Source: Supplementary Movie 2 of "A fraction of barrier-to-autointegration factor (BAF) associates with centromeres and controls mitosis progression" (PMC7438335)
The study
The authors work in cultured Drosophila S2 cells on BAF, a small chromatin-binding protein of the nuclear envelope, and on its relation to the centromere protein CENP-C and the phosphatase PP4. They combine RNAi, immunostaining, biochemistry and live imaging.

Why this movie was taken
It is part of the live imaging of mitosis. The cells stably express Nup-107::mRFP (red, a nuclear pore component used to label the nuclear envelope) and an RNAi-resistant GFP-tagged CENP-C (green) that lacks the FIM, the short motif that binds the PP4 subunit Falafel. Endogenous CENP-C was depleted with dsRNA. A separate movie shows cells with GFP-CENP-C that keeps the motif. Left panel: transmitted light, projection of three z-planes. Right panel: merged red and green fluorescence, maximum projection of all planes. Spinning disc, one stack every 2 min; the printed clock (hours:minutes) runs from -00:20 to 01:20, with zero set by the authors. Neighbouring cells are also in view. No scale bar is given.

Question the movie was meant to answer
How does a cell with this CENP-C version go through mitosis, how long do its stages take, and what does the nuclear envelope marker do meanwhile?

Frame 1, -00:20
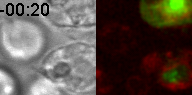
The system is a dividing Drosophila S2 cell and the link between its centromeres and its nuclear envelope. CENP-C sits on centromeric chromatin and supports kinetochore assembly, so chromosomes can attach to the spindle. BAF crosslinks chromatin and tethers it to inner envelope proteins. From other work, phosphorylation loosens BAF from DNA at mitotic entry and PP2A-Ankle2 helps it return at exit (PMC11379398, PMC11835388), while a small unphosphorylated pool, made with PP4, stays at centromeres and supports their assembly (PMC9968693). Here CENP-C lacks the motif that binds Falafel and so cannot bring PP4 to centromeres (PMC4354016). The experiment asks whether losing this docking site alters mitotic timing or the Nup-107-marked envelope.

The likely subject, a cell with moderate GFP-CENP-C, is in interphase or not far from mitotic entry: Nup-107 forms an almost complete rim around the nucleus that holds the CENP-C signal, and transmitted light shows no spindle or furrow. A separate compact Nup-107 patch already lies in its cytoplasm, outside that rim. CENP-C forms a brighter patch over a weak nuclear haze, probably clustered centromeres plus unbound protein, though single centromeres are not resolved. One neighbour expresses far more GFP-CENP-C, saturating its nucleus and spilling into its cytoplasm, so expression varies widely. The remaining cells show little or no GFP-CENP-C.

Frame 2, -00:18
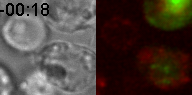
The subject cell may be preparing for mitosis, because its centromeres now look less clustered while its nuclear envelope still stands. CENP-C, a compact patch two minutes ago, now forms several small foci spread across the nuclear region over a weak haze. Interphase centromeres in Drosophila cells often cluster, and they separate as chromosomes condense and individualise, so early prophase is a reasonable guess. The foci also suggest that CENP-C without the Falafel-binding motif still accumulates at discrete sites, presumably centromeres.

Nup-107 is dimmer and patchier than before but still encircles the CENP-C region as a rim, now a wider one, with the separate cytoplasmic patch beside it. The lower rim contrast could be early loosening of pore complexes, but the cell also shifted and changed focus, so a tilted or displaced nucleus could produce both changes. Transmitted light shows no spindle or furrow. Continued spreading of the foci and loss of the rim would support mitotic entry.

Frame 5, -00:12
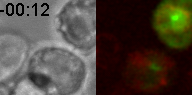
The subject cell's centromeres are regrouping inside a nucleus whose boundary is still in place, so it has probably not yet entered prometaphase. CENP-C first formed a short row of foci with a fainter group apart from it. The row then tightened into one short bar off-centre in the nuclear region, while the separate group faded to a trace. The continued spreading I suggested earlier did not occur, so prophase separation is less well supported; centromeres reclustering in a nucleus that turns would explain the change as well.

Nup-107 still borders most of the CENP-C region, patchily and with one bright spot, and remains lower inside it. The separate patch persists beside this rim. Pore complexes have therefore not come apart on a scale this movie can show. The CENP-C haze is weaker but still lies mainly within the bordered area. The cell outline is rounder, but no spindle is visible. CENP-C lacking the motif stays in discrete foci throughout.

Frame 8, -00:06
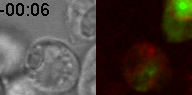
The subject cell's nuclear boundary is starting to weaken, and its centromeres have not gathered into a plate, so the cell looks to be close to mitotic entry rather than settled in prometaphase. At -00:08 Nup-107 still outlines the region holding the CENP-C haze; by -00:06 only part of that border stands out, most clearly on the side toward the cell periphery. The separate Nup-107 patch stays to one side. The main CENP-C bar bent, then broadened into an irregular cluster, while a fainter second patch became visible at the far side of the haze.

Transmitted light shows a smoother central zone with granules to one side, which could be a nucleus or a forming spindle region; no furrow is visible. The two CENP-C groups are unlikely to be segregating sister centromeres, since they are unequal and no plate preceded them. Centromere clusters at different places in a nucleus that is turning would explain them better. CENP-C lacking the motif still concentrates at these sites.

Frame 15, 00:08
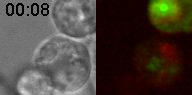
The subject cell has probably entered prometaphase: its nuclear boundary is gone, but its chromosomes are not yet aligned. The partial Nup-107 border around the CENP-C region faded and was no longer traceable around clock zero, which would fit the authors setting zero at envelope breakdown. Nup-107 is now a dim haze plus a one-sided patch away from the centromeres, already visible before zero and later more compact. It may be membrane-associated pore material or another cytoplasmic pool, but not an envelope re-forming on chromatin.

CENP-C lacking the motif still marks discrete sites. Two patches merged into an irregular cluster by about zero; a smaller group then appeared apart from it and persists. With no plate beforehand and such unequal groups, anaphase is unlikely. The smaller group could be unaligned chromosomes. It could also be CENP-C that has left centromeres: in fixed Drosophila cells, part of the motif-lacking CENP-C shifts during mitosis toward the spindle and its poles, although it is centromeric in interphase (PMC4354016). This movie has no pole or DNA marker to decide. A smooth, granule-poor zone in transmitted light may be the spindle region, but no spindle fibres or furrow are visible.

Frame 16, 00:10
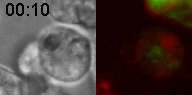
The subject cell is probably still in prometaphase, with its chromosomes not yet gathered into a plate. The main CENP-C cluster and the smaller group apart from it both persist. They moved along with the whole cell, and the gap between them barely changed, so nothing here indicates either congression or segregation. CENP-C without the Falafel-binding motif therefore remains concentrated at these sites ten minutes after the authors' zero.

Nup-107 still forms no rim around either group. Its one-sided patch looks somewhat broader but stays away from the centromeres, which favours a cytoplasmic or membrane-associated pool over envelope re-forming on chromatin.

The cell now has a more circular outline. That would fit mitotic rounding, in which the cortex stiffens, but the cells beside it also shifted and the focus changed, so part of this may be altered contact or view. The rounded body near the cell edge, probably a vacuole, darkened with that focus change. No furrow is visible.

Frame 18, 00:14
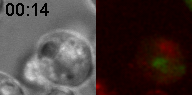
The subject cell is probably still in prometaphase, with most of its centromeres drawn closer together while a minority stays outside the main group. The main CENP-C cluster loosened into a short, open-looking band and then became a denser, brighter bar. This could be progress toward alignment, although the cell also moved and refocused, and a turning cluster could look similar. The smaller group remains near the cell edge at about the same distance, so neither congression nor anaphase separation is evident. CENP-C lacking the Falafel-binding motif still concentrates at these sites.

In transmitted light, a smooth zone now overlaps the main CENP-C cluster, as expected where chromosomes and spindle exclude organelles, though no fibres are visible. The Nup-107 patch overlies the granular cytoplasm beside it, supporting an organelle- or membrane-associated pool; no rim surrounds the centromeres. The cell stays rounded even as the neighbour above moves away, so the rounding is unlikely to come from that contact. No furrow has formed.

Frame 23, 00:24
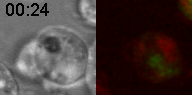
The subject cell is still in mitosis before anaphase, and its outlying centromeres may be joining the main group. The gap between the two CENP-C groups narrowed as weak signal filled it. By 00:18 they formed an uneven oblique band, and later its densest part varied without splitting into two separating sets. This fits late congression towards a plate, though a turning cell projected through all planes could also bring the groups together, so metaphase is not established. CENP-C lacking the motif still concentrates there.

Nup-107 forms no rim around the band, so nothing suggests envelope re-forming on chromatin. Its one-sided pool is broader and clearer, and a fainter one has appeared across the cell. These may be pore material in membranes gathered beside the spindle, but no spindle is resolved. In the companion cell whose CENP-C keeps the motif, Nup-107 spreads almost evenly through the cell by this stage, so the persistent pool is a difference worth noting.

The cell stays rounded without a furrow. The pale body against it was already there and lacks clear CENP-C foci, so it is not a new daughter. The motif-containing cell splits its CENP-C into two sets at 00:22 and has parted them by 00:24, so this cell is now beginning to run late by comparison, though each movie is one cell.

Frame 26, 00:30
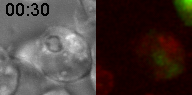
The subject cell most likely remains in mitosis before a recognisable anaphase, with its centromeres gathered loosely rather than packed into a tight plate. The CENP-C band became more open, then broadened, and by 00:30 shows two more equal, diffuse patches joined by weak signal. They lie along the band's own long axis, whereas sisters leaving an edge-on plate would part across it. The distance between them has not clearly grown either, so uneven alignment or a turning chromosome mass explains them better than segregation, though very early anaphase cannot be excluded.

The cytoplasm is clearly partitioned: with the focus shifted, granules crowd one side, under the main Nup-107 pool, while the CENP-C band lies mostly in a smooth zone. This strengthens the idea that spindle and chromosomes exclude organelles and that this Nup-107 is membrane-associated. Nup-107 still forms no rim around the centromeres, and no furrow is visible. In the motif-containing control movie, a cleft already separates the daughters at 00:30, so this cell is behind that one.

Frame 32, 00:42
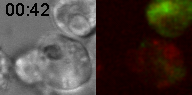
The subject cell probably remains in mitosis without a recognisable anaphase, and its CENP-C is spreading along one line rather than tightening into a plate. By 00:38 to 00:40 the band had resolved into two comparable patches, about a third of a cell diameter apart, and the haze beyond them had drawn into a faint focus on the far side of the cell. The three sites are roughly in line. By 00:42 the middle patch had faded to a streak, leaving the denser patch near the cell edge and the small far focus.

Scattered or poorly aligned chromosomes fit this, with signal still between the ends. A pole, plate and pole arrangement is another possibility, because CENP-C without this motif can shift toward spindle poles in mitosis (PMC4354016). The dimming could reflect dispersal, bleaching or focus.

Nup-107 keeps its main pool on one side of the streak and a weaker haze on the other, plus small patches near the cell edge, with no rim around the CENP-C signal. The pale attached body has rounded, but no CENP-C set has entered it, so its constricted junction is not evidence of cytokinesis. At 42 minutes this cell is still in mitosis, about 12 minutes past the point at which the motif-containing control cell had cleaved.

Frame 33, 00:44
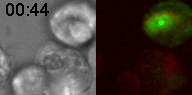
The subject cell shows no sign of leaving mitosis. Its Nup-107 stays in the one-sided pool and a weak haze, with no rim around the chromosomes. The attached pale body, by contrast, now shows a thin closed Nup-107 ring without detectable CENP-C. It is therefore probably a separate interphase cell with an intact envelope and little or no GFP-CENP-C, rather than an outgrowth of the subject. The ring probably came into view because the focus shifted; nothing suggests it re-formed on segregated chromosomes.

The strongly expressing neighbour also came into focus: one intense CENP-C focus sits in its nuclear haze, partly bordered by Nup-107. Clustered interphase centromeres would explain this, although overexpressed protein could aggregate.

The subject's CENP-C faded to a diffuse patch near the cell edge, and the outlying focus disappeared. With the focus changed, this cannot be read as loss from centromeres or as anaphase. No furrow is visible.

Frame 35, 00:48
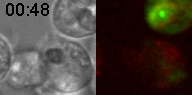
The subject cell still appears to be in mitosis, with its CENP-C spread unevenly across the cell rather than divided into two clear sets. CENP-C sharpened at 00:46 into foci within the patch near the cell edge, and a weak focus reappeared toward the opposite side, before both blurred again by 00:48. Their return supports the earlier view that the fading at 00:44 was a focus effect and not loss of CENP-C from these sites. The two ends remain unequal, with faint signal between them. Scattered or unaligned chromosomes fit, and so does some CENP-C sitting at spindle poles; a lopsided anaphase cannot be excluded either, but no furrow has formed.

Nup-107 stays mainly in its one-sided pool, which is somewhat patchier, and does not enclose either CENP-C group, so the envelope is not visibly re-forming. The attached cell's Nup-107 ring gave way to a faint haze as that cell shifted and the focus changed, so this is no evidence that its envelope broke down. The strongly expressing neighbour keeps its single CENP-C focus inside a nucleus partly bordered by Nup-107, as expected in interphase.

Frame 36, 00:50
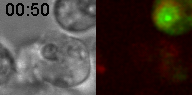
The subject cell has not visibly progressed: it still looks mitotic, with no anaphase or envelope re-formation that can be recognised. CENP-C keeps its diffuse patch near the cell edge and a weak trail toward the Nup-107 pool, so the centromeres remain unevenly spread and are not parting into two matched sets. Both markers dimmed together while the transmitted-light focus changed, so the fading is better explained by focus than by CENP-C leaving centromeres or Nup-107 being redistributed. What Nup-107 remains visible is still loosest around the granular side and encloses no CENP-C.

The cell's outline became less circular, with a flatter outer side. Early anaphase elongation or relaxation of the rounded cortex could do this, but without separating centromeres or a furrow, a different optical section or shifting contacts are likelier. The strongly expressing neighbour moved slightly and keeps its single CENP-C focus in an interphase-like nucleus. At 50 minutes, mitotic exit is still not demonstrated.

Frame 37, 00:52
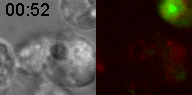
The subject cell still looks mitotic, with unevenly spread CENP-C and no sign of exit. CENP-C keeps its patch near the cell edge, and a weak focus has reappeared on the opposite side, close to the attached cell, with only faint signal between. This focus has come and gone before, so its return fits an outlying CENP-C site, on chromosomes or at a pole, moving in and out of focus better than a new anaphase separation. The two groups remain very unequal.

Nup-107 again shows its one-sided pool, over the granular cytoplasm, and encloses neither CENP-C group. The thin Nup-107 ring is back in the attached cell, beside the weak focus but not around it. This supports an intact interphase nucleus there, lost from view earlier by focus, although the proximity means a small re-forming nucleus cannot be wholly excluded.

The subject's outline is circular again, so the flattening at 00:50 was not the start of anaphase elongation. No furrow is visible.

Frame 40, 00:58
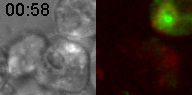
The subject cell may be approaching or starting mitotic exit, because the middle of the cell is losing CENP-C and two groups are left near its opposite sides. The patch near the cell edge persists but is dimmer by 00:58, while the weak signal opposite became a broad haze near the contact with the strongly expressing neighbour. By 00:58 the two contain similar amounts of CENP-C, about three-quarters of a cell diameter apart. That distance has hardly changed, however, and both are diffuse, so anaphase movement is not shown. Sister sets partly out of focus, CENP-C at spindle poles, and scattered chromosomes all remain possible.

Nup-107 stays in its one-sided pool between them and reaches alongside the edge patch without clearly enclosing it, so envelope re-formation is not established.

A sharper cleft now separates the attached cell, whose Nup-107 ring has faded again. No CENP-C lies within it, so the cleft more likely reflects two separate cells than cytokinesis. The subject's outline became squarer as the strongly expressing neighbour pressed close, so contact could explain this without cortical relaxation.

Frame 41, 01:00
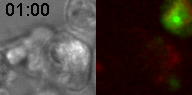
The subject cell still cannot be shown to have left mitosis, but its edge centromere group has become easier to recognise. CENP-C there went from a dim smudge to a rounder, brighter patch without moving appreciably, and it lies over a smooth, granule-poor zone. This could be chromosomes gathering tightly, or the group coming back into focus, as has happened before.

The haze near the strongly expressing neighbour stays broad and weak, and its distance from the edge patch has hardly changed. Two groups on opposite sides of the cell would also suit a late, lopsided anaphase, yet no movement apart or furrow supports that.

Nup-107 remains in the pool between them, over granular cytoplasm, and forms no rim around the compact patch, so an envelope is not visibly re-forming there. The upper neighbour has drawn back, yet the subject's outline remains angular, which slightly weakens my contact explanation and leaves some loss of mitotic rounding possible.

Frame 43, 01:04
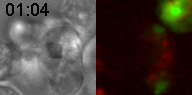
The subject cell may now be in a late anaphase, because its two CENP-C groups have become more comparable and lie farther apart, near opposite ends of the cell. The group beside the strongly expressing neighbour stayed a weak haze at 01:02, then condensed into a small bright patch by 01:04, while the edge group sharpened and brightened, with a small extra focus beyond it. Their separation grew only slightly at first and then clearly. Each lies over a smooth zone at one end of a more elongated cell, with granules and Nup-107 stretched between, as expected if chromosomes had been pulled to opposite poles.

This strengthens the lopsided anaphase I treated as less likely. Still, scattered chromosomes coming into focus in a tilting cell remain possible, since no plate or clean split was seen. Nup-107 reaches both groups but encloses neither, and the slight narrowing above the edge group is not yet a convincing furrow.

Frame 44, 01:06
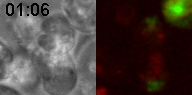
The subject cell is now more convincingly in late anaphase, with two CENP-C sets held at opposite ends of a longer cell. The whole cell shifted, but the sets moved slightly farther apart and became more similar in size. The edge set widened into a short bar lying across the cell's long axis, as expected for centromeres pulled poleward together. The other set broadened and now stands clear of the strongly expressing neighbour, so it probably belongs to the subject and is not spill from that cell.

Each set lies in a smooth, rounded lobe, with granules between them. The lobe at the edge is more sharply set off, perhaps by early ingression, but this narrowing is off-centre and no furrow is established.

Nup-107 has thinned in the middle, leaving a pool beside the edge set and a weaker haze with a spot near the other. Membranes may be partitioning between the future daughters, yet neither set has a rim, so envelope re-formation is not visible. The separate thin ring probably marks the attached cell's interphase nucleus.

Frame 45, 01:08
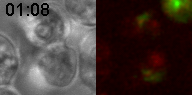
The subject cell now appears to be in cytokinesis: its two CENP-C sets lie in separate rounded bodies, with a bright cleft between them where granular cytoplasm was continuous two minutes ago. In animal cells an actomyosin ring makes such a cut between separated chromosome sets, so late anaphase or telophase is now well supported. The focus also changed, so the furrow may have formed earlier and only become clear here, and a remaining bridge cannot be excluded.

The CENP-C sets are slightly closer together, as expected if poleward movement has ended and the daughters are rounding, though tilt could contribute. The lower set is now a shallow arc of uneven foci.

Nup-107 is almost absent across the cleft and forms a compact pool in the lower daughter and a weaker one in the upper, both on the inward side of the centromeres. It overlaps CENP-C in places, perhaps from early contact with chromatin or from projection, but no closed rim shows that the envelope has re-formed.

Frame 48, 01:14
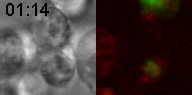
The daughter nuclei now appear to be re-forming, with Nup-107 gathering at the margin of each chromosome set. In the upper daughter a bright Nup-107 crescent caps the inward side of the CENP-C at 01:10; by 01:12 CENP-C has rounded up and Nup-107 borders much of it. In the lower daughter, the arc of centromeres broadened into a rounder mass with a few foci in a haze. Nup-107 appeared at its lower edge while the inward pool persisted; by 01:14 that pool is no longer distinct and patchy Nup-107 surrounds much of the mass. Membrane carrying pore proteins may have spread from the pool over the chromatin, but a change of focus or rotation could equally hide the pool. The CENP-C haze may mean resumed nuclear import.

The envelope marker therefore reaches chromatin without CENP-C's Falafel-binding motif, about 8 to 10 minutes after the CENP-C sets began to move apart between 01:00 and 01:02. In the motif-containing control movie, Nup-107 likewise returns first on the inward side, 6 to 8 minutes after the sets split. This landmark thus shows no clear delay, though an earlier, unseen anaphase onset would lengthen it, and sealing is not shown. The upper set is lost at 01:14, probably out of focus or hidden by the strongly expressing neighbour. Daughters remain distinct but touching, so abscission is unresolved.

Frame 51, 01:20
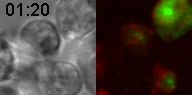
Both daughters now appear to be rebuilding nuclei, so the envelope marker can surround chromatin even though this CENP-C lacks its Falafel-binding motif. In the upper daughter, CENP-C returned as a small focus beside a Nup-107 patch, and by 01:18 Nup-107 outlined much of a rounded CENP-C haze. At 01:20 that outline is broader and fainter, which could mean nuclear expansion or a changed section. In the lower daughter, a centromere focus stands out in a rounder haze partly bordered by Nup-107, consistent with centromeres clustering and nuclear import resuming, though neither is proven.

The lower daughter's inward Nup-107 pool is distinct again beside the new rim, so some pore-bearing membrane apparently remains outside the nucleus.

The daughters are distinct round cells, but abscission is unresolved. The CENP-C sets began to move apart only about 60 minutes after zero, against about 22 minutes in the motif-containing control movie. That fits other work in which disturbing centromeric BAF lengthens the time to anaphase (PMC9968693). Here it suggests slow chromosome attachment or alignment, though neither is reported directly and only one cell of each kind is compared.

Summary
CENP-C marks centromeres, where chromosomes couple to the spindle, and Nup-107 follows pore material as the envelope breaks down and reforms. From other work, most BAF loosens from DNA in mitosis, while a small pool made with PP4 stays at centromeres and supports their assembly (PMC9968693).

Nup-107 bordered nearly the whole nucleus until -00:08, part of it at -00:06, and none traceably by about 00:00, probably mitotic entry. A one-sided Nup-107 pool, already present at -00:20, remained. From about 00:08 to 00:54, CENP-C shifted between bars, bands and unequal groups, without a convincing plate. By 00:58 two groups with similar amounts of CENP-C were left near opposite sides. They moved apart from 01:00 to 01:06, their separation growing by roughly 40% as the cell elongated, so anaphase was under way; a cleft lay between them at 01:08. Nup-107 capped or touched the CENP-C by 01:08–01:10 and outlined much of it by 01:12–01:20, so nuclei were probably re-forming. Motif-lacking CENP-C kept to discrete sites, which need not all be centromeres.

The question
The movie answers much of this, and the motif-containing control movie helps. The cell segregates its CENP-C and forms two daughters, but slowly: the sets begin to part about 60 minutes after zero, against 22 in the control, and the cleft appears at 01:08 against 00:30. Onset could be earlier if focus hid it. Nup-107 returns to chromatin about 8–10 minutes after the sets start to part, against 6–8 in the control, so this landmark shows no clear lag. The authors' caption reports longer intervals both from breakdown to anaphase and from anaphase to envelope re-formation; the second is not evident by this measure. One cell of each kind shows direction, not frequency. The movie cannot show whether the envelopes seal, recruit BAF or contain every chromosome.

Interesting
1. Nup-107 never disperses fully. Its brightest part stays about 2.2–2.5 times the cell's median until 00:48, whereas in the control it falls to about 1.5 after breakdown. The pool predates mitosis and overlies granular cytoplasm, so it could be pore-bearing membrane that fails to disassemble rather than remnant envelope. The pool is clear; its identity is a guess. Expression differs between the cells, so matched cells with ER, lamin and tubulin markers would test it.

2. A minority of CENP-C lies apart from the main group for long periods, and at 00:38–00:40 three sites are roughly in line. These could be unaligned chromosomes holding the checkpoint on, or CENP-C displaced toward spindle poles, as fixed cells with this mutant show (PMC4354016). Confidence is low to moderate, since focus and tilt interfere; CENP-A, histone and tubulin labels would separate the two, and Mad2 inhibition would test the checkpoint.

3. CENP-C lies at one edge of the upper daughter's Nup-107 outline at 01:20. The control daughters also carry CENP-C near one side of the new rim, so this probably reflects normal clustering near the envelope rather than a defect. Confidence is low; single planes with lamin and a nuclear-import reporter would decide.

